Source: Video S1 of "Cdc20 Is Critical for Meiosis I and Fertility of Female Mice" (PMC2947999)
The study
Cdc20 is an activating subunit of the anaphase-promoting complex/cyclosome (APC/C), which marks proteins for destruction during cell division. The authors made mice with graded reductions in Cdc20 and examined their health, fertility and germ cells.

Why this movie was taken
To follow chromosomes directly in a living primary oocyte during the first meiotic division. The oocyte is from a Cdc20 −/H female (one knockout and one hypomorphic allele, so little Cdc20 protein). It was injected with H2B-mRFP mRNA, which marks chromosomes red, while held in prophase I arrest with dbcAMP; the drug was then removed to let meiosis resume. According to the methods, filming began about 1 h after germinal vesicle breakdown (GVBD), at 37°C, with a 40x objective and one image every 20 min. Left panel: transmitted-light (apparently DIC) image overlaid with the red signal; right panel: red signal alone. The printed clock (h:min:s) starts at zero with the first frame and runs to about 7 h. No scale bar is shown.

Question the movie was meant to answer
How do the chromosomes move and become distributed in this oocyte over the recorded period?

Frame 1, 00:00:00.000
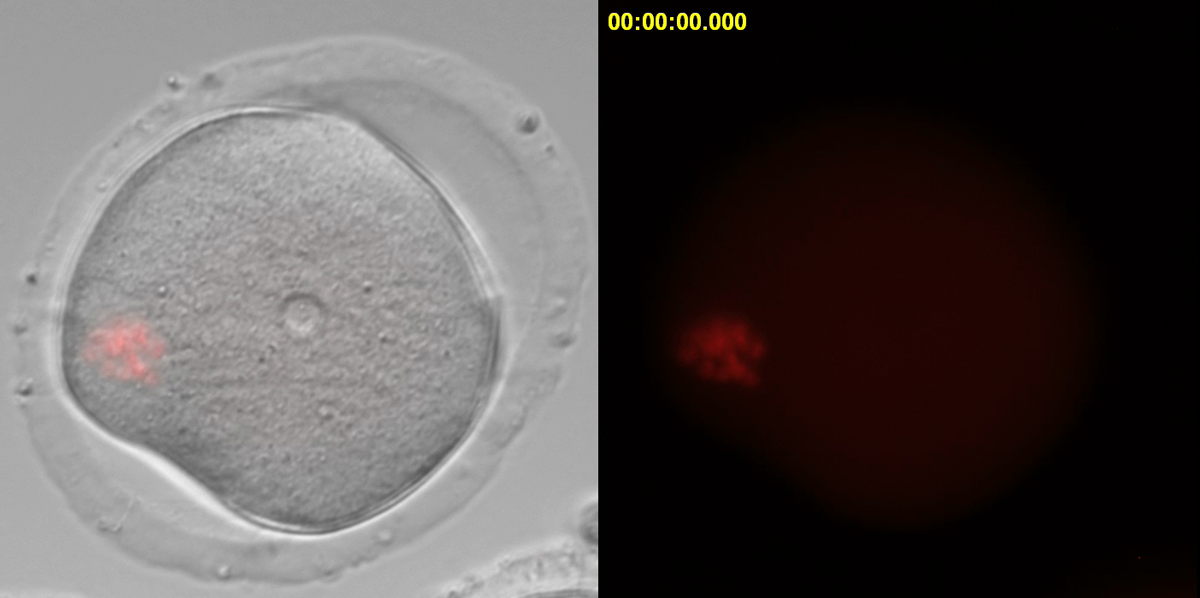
This is a fully grown mouse oocyte inside its zona pellucida, carrying out meiosis I. Once cAMP falls, Cdk1–cyclin B dissolves the germinal vesicle. A mouse oocyte has 20 bivalents, paired homologs held together by crossovers and arm cohesin, and a spindle normally takes several hours to capture and align them. When the spindle checkpoint is satisfied, Cdc20 activates the APC/C, which marks securin and cyclin B1 for destruction. Separase then cuts arm cohesin, the homologs part, and one set leaves in a small polar body. The movie asks how chromosomes behave when Cdc20 is scarce: anaphase could come late, fail, or begin before its steps are coordinated.

The oocyte is now in early prometaphase, about 1 h after GVBD by the methods. No nuclear envelope is visible, and H2B-mRFP shows condensed chromosomes as a loose, clumpy cluster with no metaphase plate. The spindle is unlabelled, so it is probably still assembling around them. The cluster already lies close to the cortex, probably because the germinal vesicle was off-centre, which would leave a short path to the division site. The faint cytoplasmic signal is probably H2B-mRFP not bound to chromatin. No polar body is evident, so homolog segregation still lies ahead.

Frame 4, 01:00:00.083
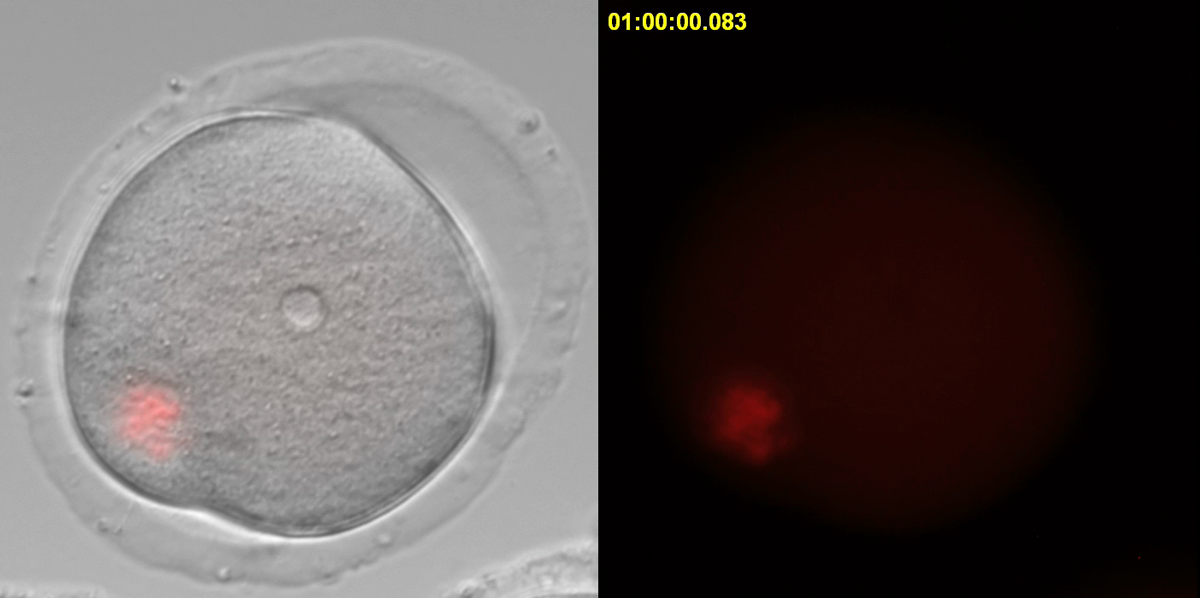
The oocyte is still in prometaphase, about 2 h after GVBD by the methods, and its bivalents are filling the gaps between them without yet packing into a smaller group. The dark spaces between H2B-mRFP clumps partly close, but the outline of the cluster covers about the same area as at the start, so the bivalents have probably rearranged more than they have gathered; tilt or focus could also blur the gaps. Microtubules growing around the chromosomes are probably shuffling them within a forming spindle. No metaphase plate has formed, and no homologs have separated.

The chromosome mass has also travelled along the cortex by roughly a sixth of the oocyte's diameter, fastest in the first 20 min and then slowing, without moving closer to the surface. The neighbouring cortical indentation shifted the same way and became shallower, so the oocyte is probably turning and rounding up inside its zona. Actin-driven movement of chromosomes through the cytoplasm could contribute, but is not shown.

Nothing yet points to a Cdc20 shortage: at this stage the spindle checkpoint normally restrains APC/C–Cdc20, so its anaphase role is still untested.

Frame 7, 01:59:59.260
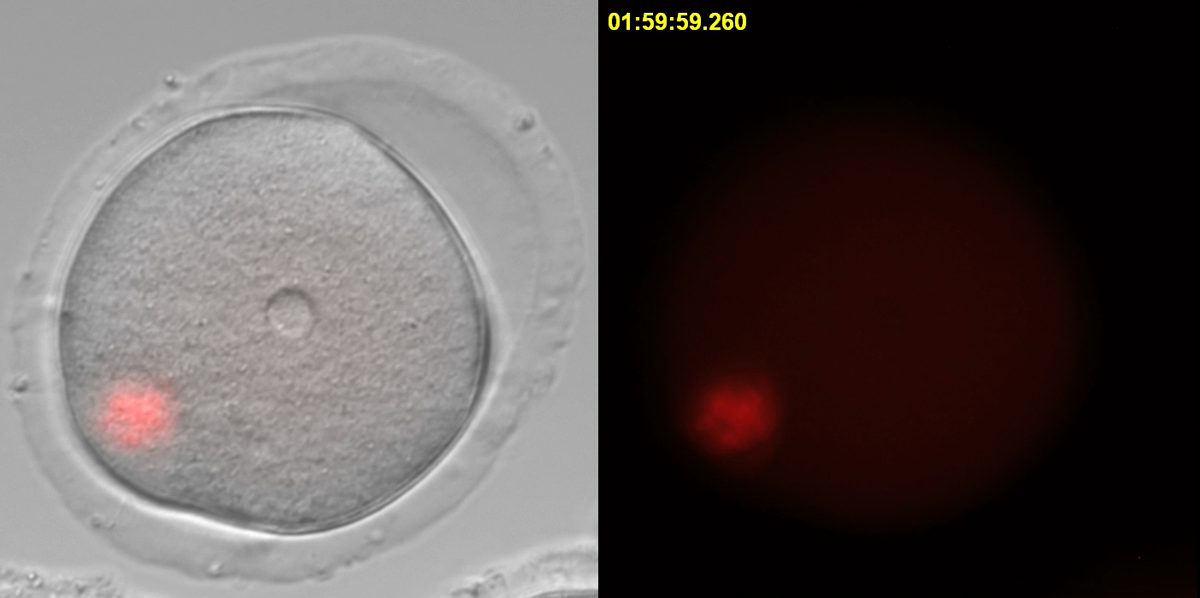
The oocyte is still in prometaphase, about 3 h after GVBD, and its bivalents form a rounder group that has not yet become smaller. Lobes that projected from the H2B-mRFP mass are drawn in during the first 20 min, but the group's footprint then stays as large as before or slightly larger, and its inner detail fades, partly perhaps through focus. The outline changes from frame to frame without narrowing into a plate, so bivalents are probably still shifting as microtubules attach and let go. In other mouse oocytes, this is when a microtubule ball becomes bipolar. A plate seen face-on could also look round, so alignment cannot be excluded.

The chromosomes end slightly nearer the cortex, mostly through an early step, while the cortical indentation flattens further. Continued turning and rounding of the oocyte could explain much of this. Actin-driven migration is possible, but the shift is small.

No homologs separate and no polar body forms. That is expected at this stage even with normal Cdc20, so the movie still shows no defect.

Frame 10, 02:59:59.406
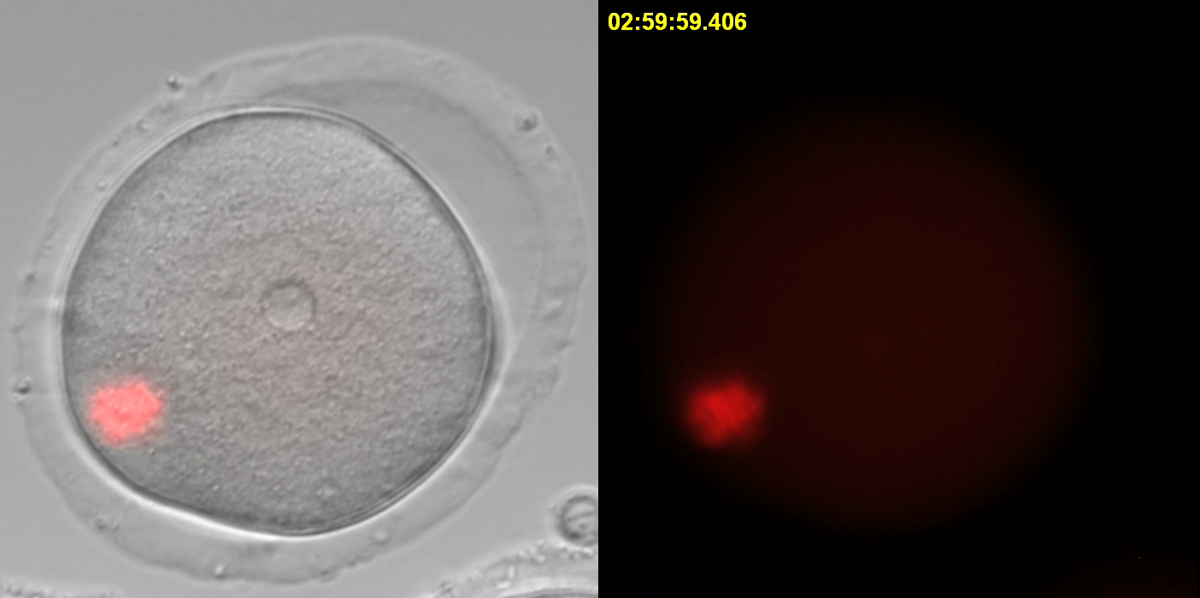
The oocyte is still in prometaphase, about 4 h after GVBD, and its bivalents are now packing into a tighter group. The H2B-mRFP mass becomes smaller, brighter and sharper-edged, most clearly at 2 h 40 min, which fits bivalents packing closer within a spindle, though the mass moving into focus could account for much of it. Its outline still changes between frames, and no plate is seen edge-on, so alignment is probably incomplete, or the plate is tilted towards the viewer.

The chromosomes slide along the cortex for about 40 min, then return in the next 20 min, ending near their starting place. This reversal argues against steady travel along the cortex. The whole mass moves together, so the unlabelled spindle may be drifting or swivelling, or the oocyte may be rocking inside its zona. Meanwhile the mass edges steadily nearer the surface, by only about 2% of the oocyte's diameter over the hour, so slow migration towards the cortex remains possible.

The homologs stay together and no polar body forms. The checkpoint could still be holding APC/C–Cdc20 inactive, so a Cdc20 shortage cannot yet be distinguished.

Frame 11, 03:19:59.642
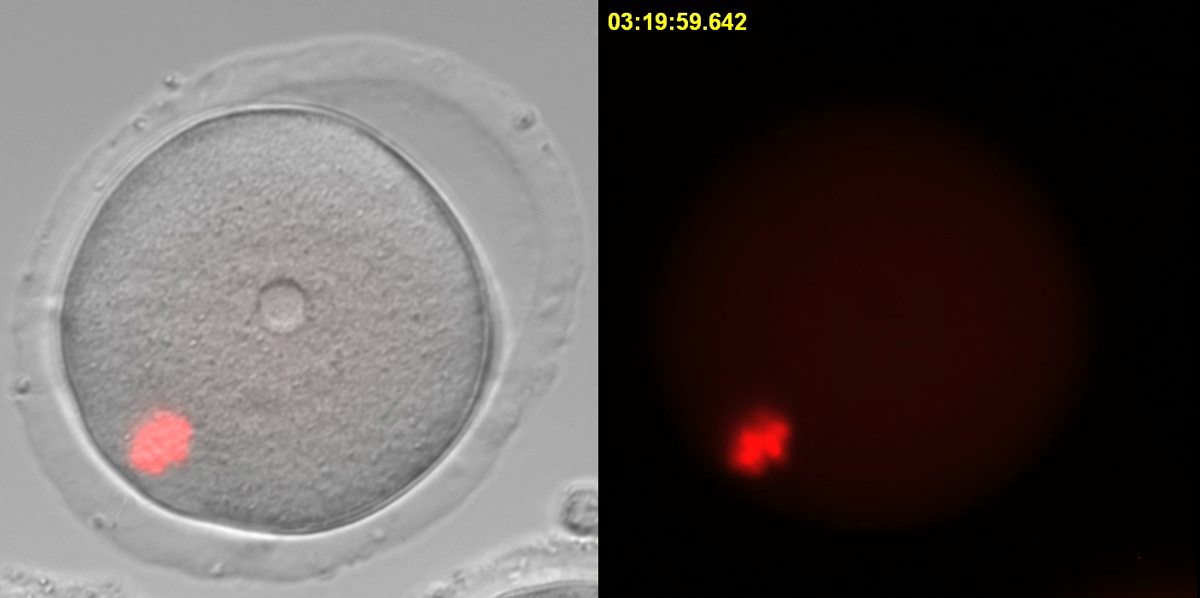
The bivalents pack into a tighter, lobed group about 4 h 20 min after GVBD, which fits continued congression on the spindle. The H2B-mRFP mass is smaller, brighter and somewhat longer than wide, with a notch between two unequal lobes. It may be a forming plate seen obliquely, although better focus or a turned spindle could also account for part of the change.

The notch is not good evidence for anaphase: the lobes remain joined, no two sets move apart, and no polar body forms. Anaphase I usually comes several hours later in mouse oocytes, so the lobes are more likely clustered bivalents than separating homologs.

The whole group also slides along the cortex by about a tenth of the oocyte's diameter without clearly approaching it. The oocyte outline barely changes, so the spindle probably drifted or swivelled through the cytoplasm, although rotation of a nearly round oocyte could look similar. A Cdc20 effect remains untested.

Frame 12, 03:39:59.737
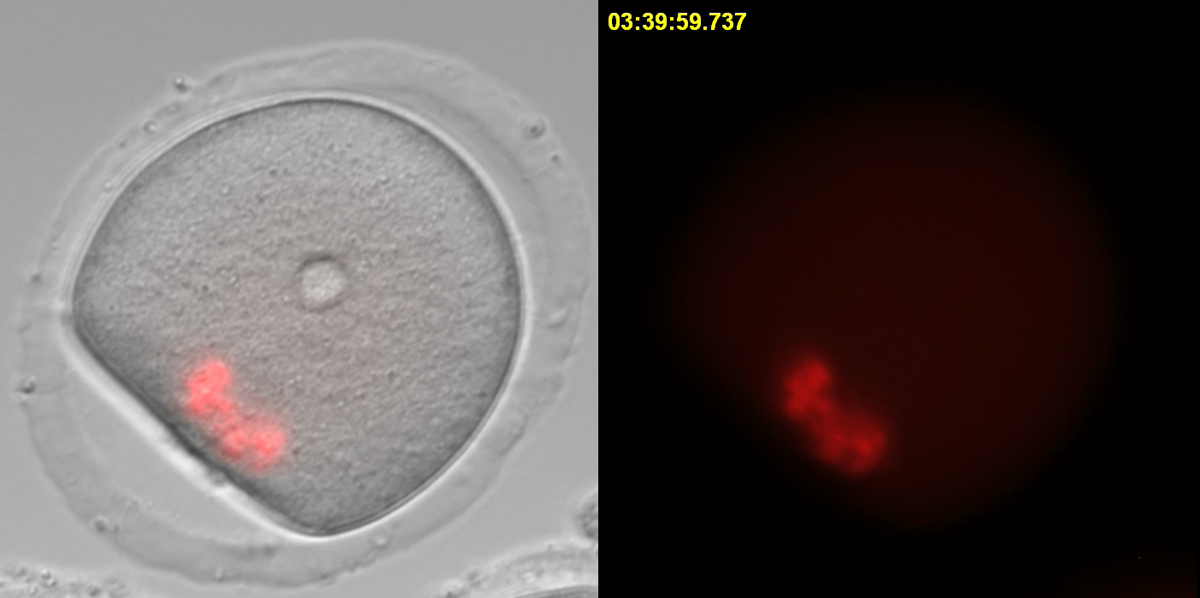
The oocyte has probably entered anaphase I: within 20 min the H2B-mRFP mass nearly doubles in length and pulls out into two clumps, which fits APC/C–Cdc20 having released separase to cut arm cohesin. Dimmer chromatin still joins the clumps, so some homologs may be lagging or unresolved, although overlap, early anaphase or focus could look similar. A bent, turned plate is less likely but not excluded.

The cortex beside the chromosomes flattens sharply and opens a gap beneath the zona, probably because actomyosin there responds to nearby chromatin and the changing spindle. The clumps lie roughly parallel to this flat face, so the unlabelled spindle would probably need to rotate to send one set outward. No polar body has formed.

My earlier firm calls of prometaphase, based partly on usual timing, may be wrong: the preceding lobed mass could have been a plate at the brink of anaphase. Scarce Cdc20 evidently does not prevent this separation, but without a control its timing cannot be judged.

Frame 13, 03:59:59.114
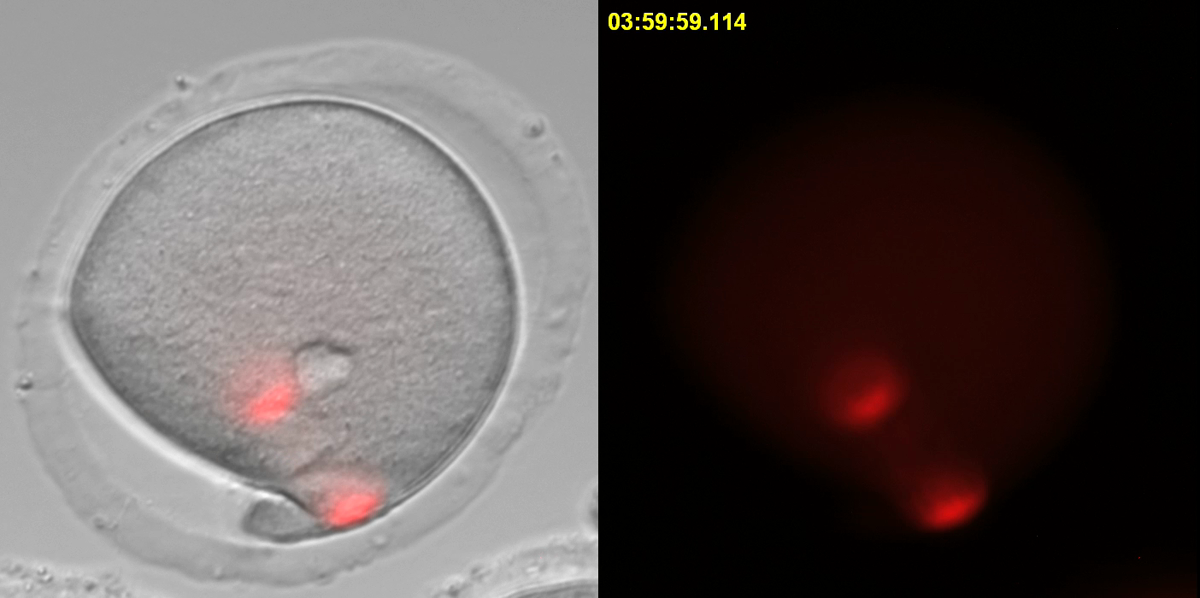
The oocyte is now in late anaphase I and has begun extruding its first polar body. Two compact, bar-like H2B-mRFP sets lie parallel to each other and across the line joining them, as expected for homologs drawn to opposite poles of an unlabelled spindle. Their spacing roughly doubles in 20 min to nearly a third of the oocyte's diameter, probably through spindle elongation, and confirms the anaphase suspected earlier. One set reaches the cortex and the other lies deeper. A fold cuts in beside the outer set and a small lobe bulges next to it, so an actomyosin furrow is probably closing, although division is incomplete.

The spindle has changed its stance to the surface without turning in space. The separation axis keeps its direction, but the midpoint between the sets moves by about a fifth of the oocyte's diameter, carrying the outer set to a stretch of cortex that the axis now meets within about 15° of the perpendicular. In other mouse oocytes, Cdk1 inactivation at anaphase triggers actin that drives the spindle into the cortex (PMC6168559); this move would fit that, but actin is unlabelled.

The chromatin joining the clumps has mostly cleared. The faint haze between them could be lagging chromatin, unbound H2B-mRFP or blur, and chromosomes cannot be counted, so scarce Cdc20 supports bulk separation here, but accurate segregation is unproven.

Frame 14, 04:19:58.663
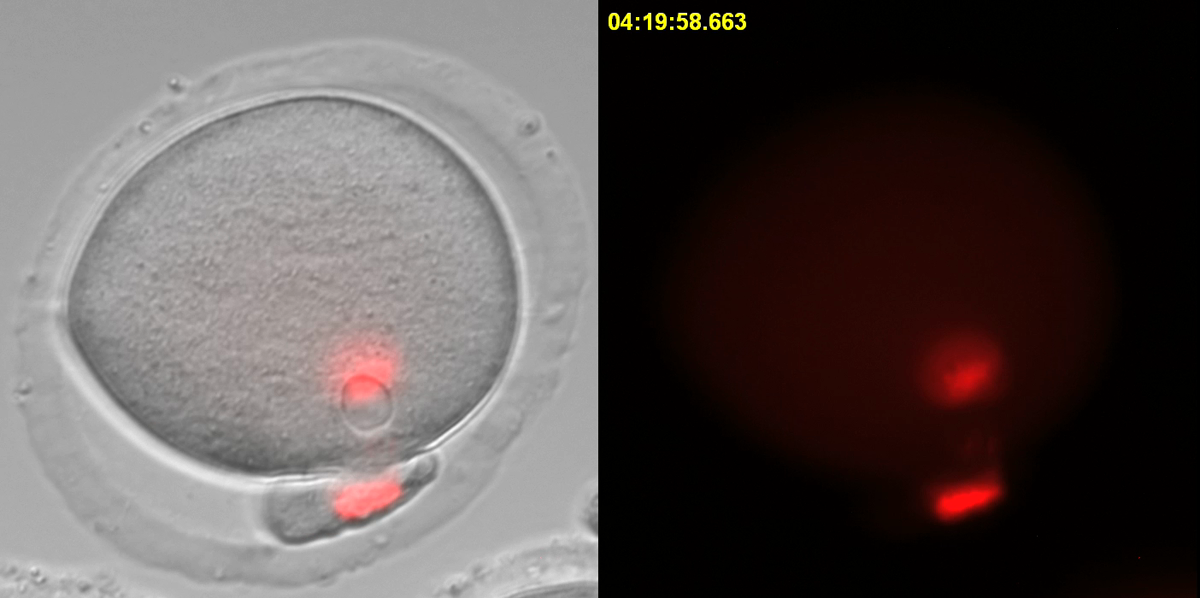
The oocyte is now pinching off its first polar body, which encloses one homolog set while the other stays in the egg. A flattened lobe lies under the zona around the outer H2B-mRFP bar, and the oocyte margin has closed across most of its base. The actomyosin ring has probably constricted around the spindle midzone, but the final cut cannot be seen.

The sets no longer move apart, so bulk separation is essentially over. Instead, the inner set swings sideways by nearly a quarter of the oocyte's diameter while the outer set barely moves, turning their axis by about 35°. The axis already met the cortex steeply, so this swing is less a late turn from lying along the cortex than a re-aiming as the neck forms, and it still meets the surface steeply. The fold began on one side, so uneven furrowing may have levered the axis round.

Faint parallel streaks now lie between the sets along the spindle axis. They could be lagging or stretched chromatin, or unbound H2B-mRFP in the midzone, so accurate segregation with scarce Cdc20 remains unproven.

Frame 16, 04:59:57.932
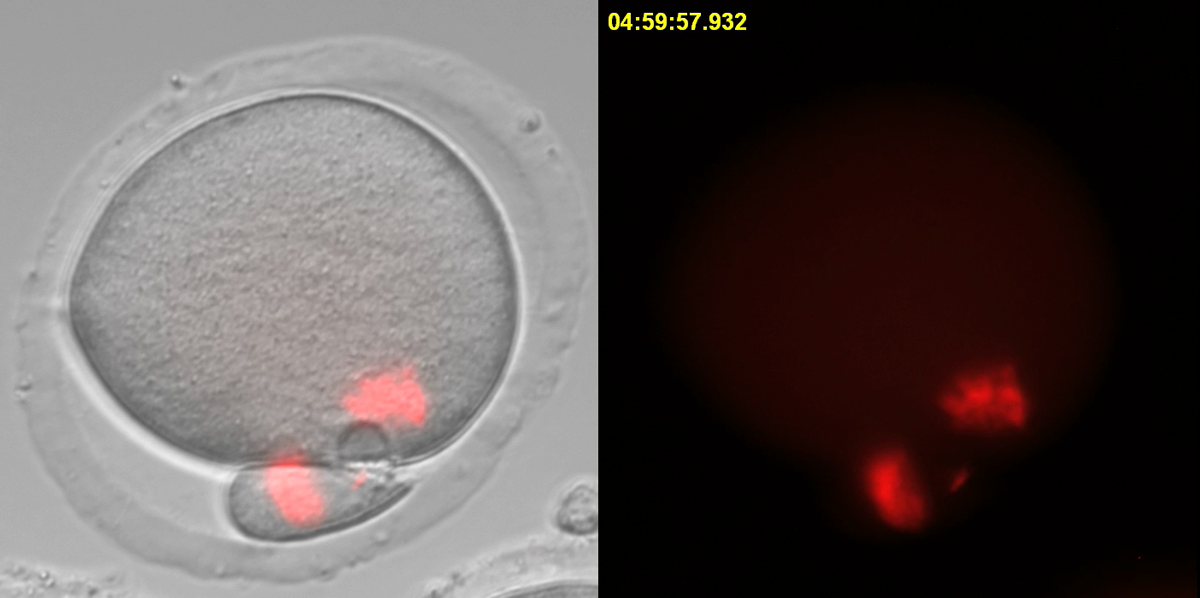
The oocyte is finishing meiosis I with chromatin apparently left between the two main homolog sets. The faint streaks on the spindle axis sharpen during the first 20 min, then give way to one compact H2B-mRFP body, detached from both sets, near the neck of the polar body. This strengthens the case for lagging chromatin over unbound H2B-mRFP. It could be a whole chromosome, a chromatid or a torn fragment, and it appears to lie on the polar-body side, possibly caught beside the midbody.

The outer set bends, then swings away from this neck as the polar body extends sideways beneath the zona, so the anaphase spindle has probably come apart. Inside the egg, the chromosomes spread into a patchy, still condensed group slightly nearer the cortex, without an obvious nucleus. That fits entry into prometaphase II as Cdk1 activity recovers.

Scarce Cdc20 thus permits bulk separation but may leave stragglers; one oocyte without a control cannot show that it causes them.

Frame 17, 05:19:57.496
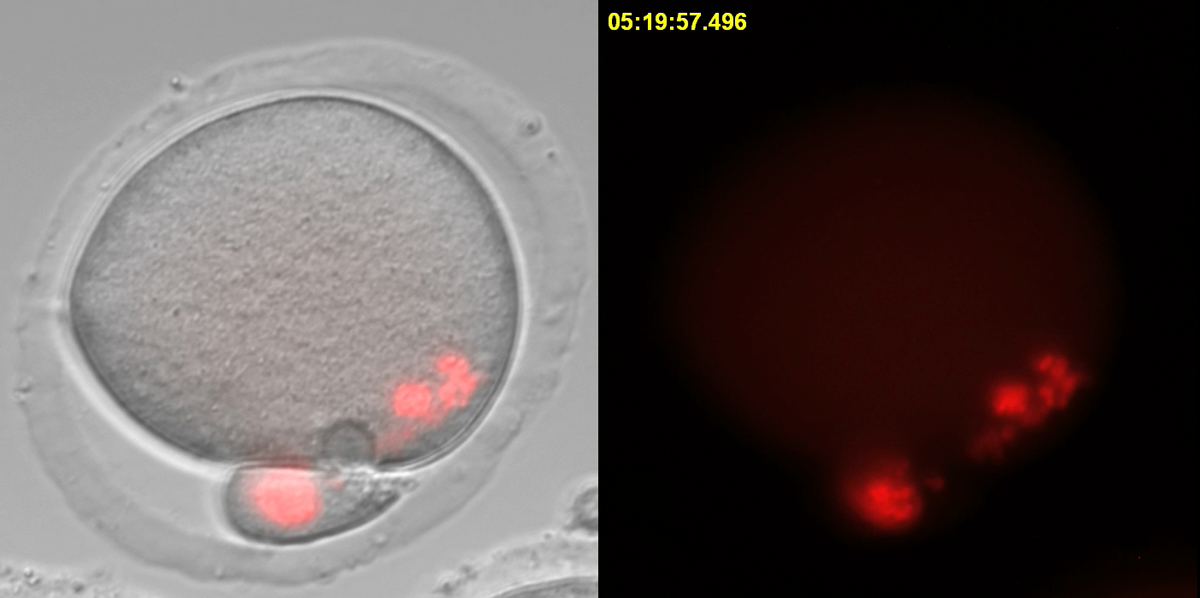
The egg's chromosomes are scattering as meiosis II begins, which fits normal prometaphase II. In 20 min the patchy H2B-mRFP mass breaks into a bright clump, a cluster of small separate bodies towards the cortex and a dim trail reaching back towards the polar body. The group now stretches along the cortex for nearly a third of the egg's diameter. They remain condensed, with no nucleus. In other, euploid mouse oocytes, prometaphase II begins about 80 min after anaphase onset, when chromosomes individualise and run towards the spindle poles, a few as far as 15 μm from the group's centre (PMC6680117). This egg scatters about 100 min after its sets began to part, and the spread is of that order if the egg has the usual diameter of about 75 μm, so the scatter alone does not suggest a defect. The long axis may mark an unlabelled new spindle lying along the cortex. Some bodies could be single chromatids, but they cannot be resolved or counted, and the dim trail may be out of focus.

The polar-body chromosomes round up from a bar into a patchy mass. The stray chromatin dims and lies nearer to them, supporting its place on the polar-body side. Whether scarce Cdc20 left it behind is untested here.

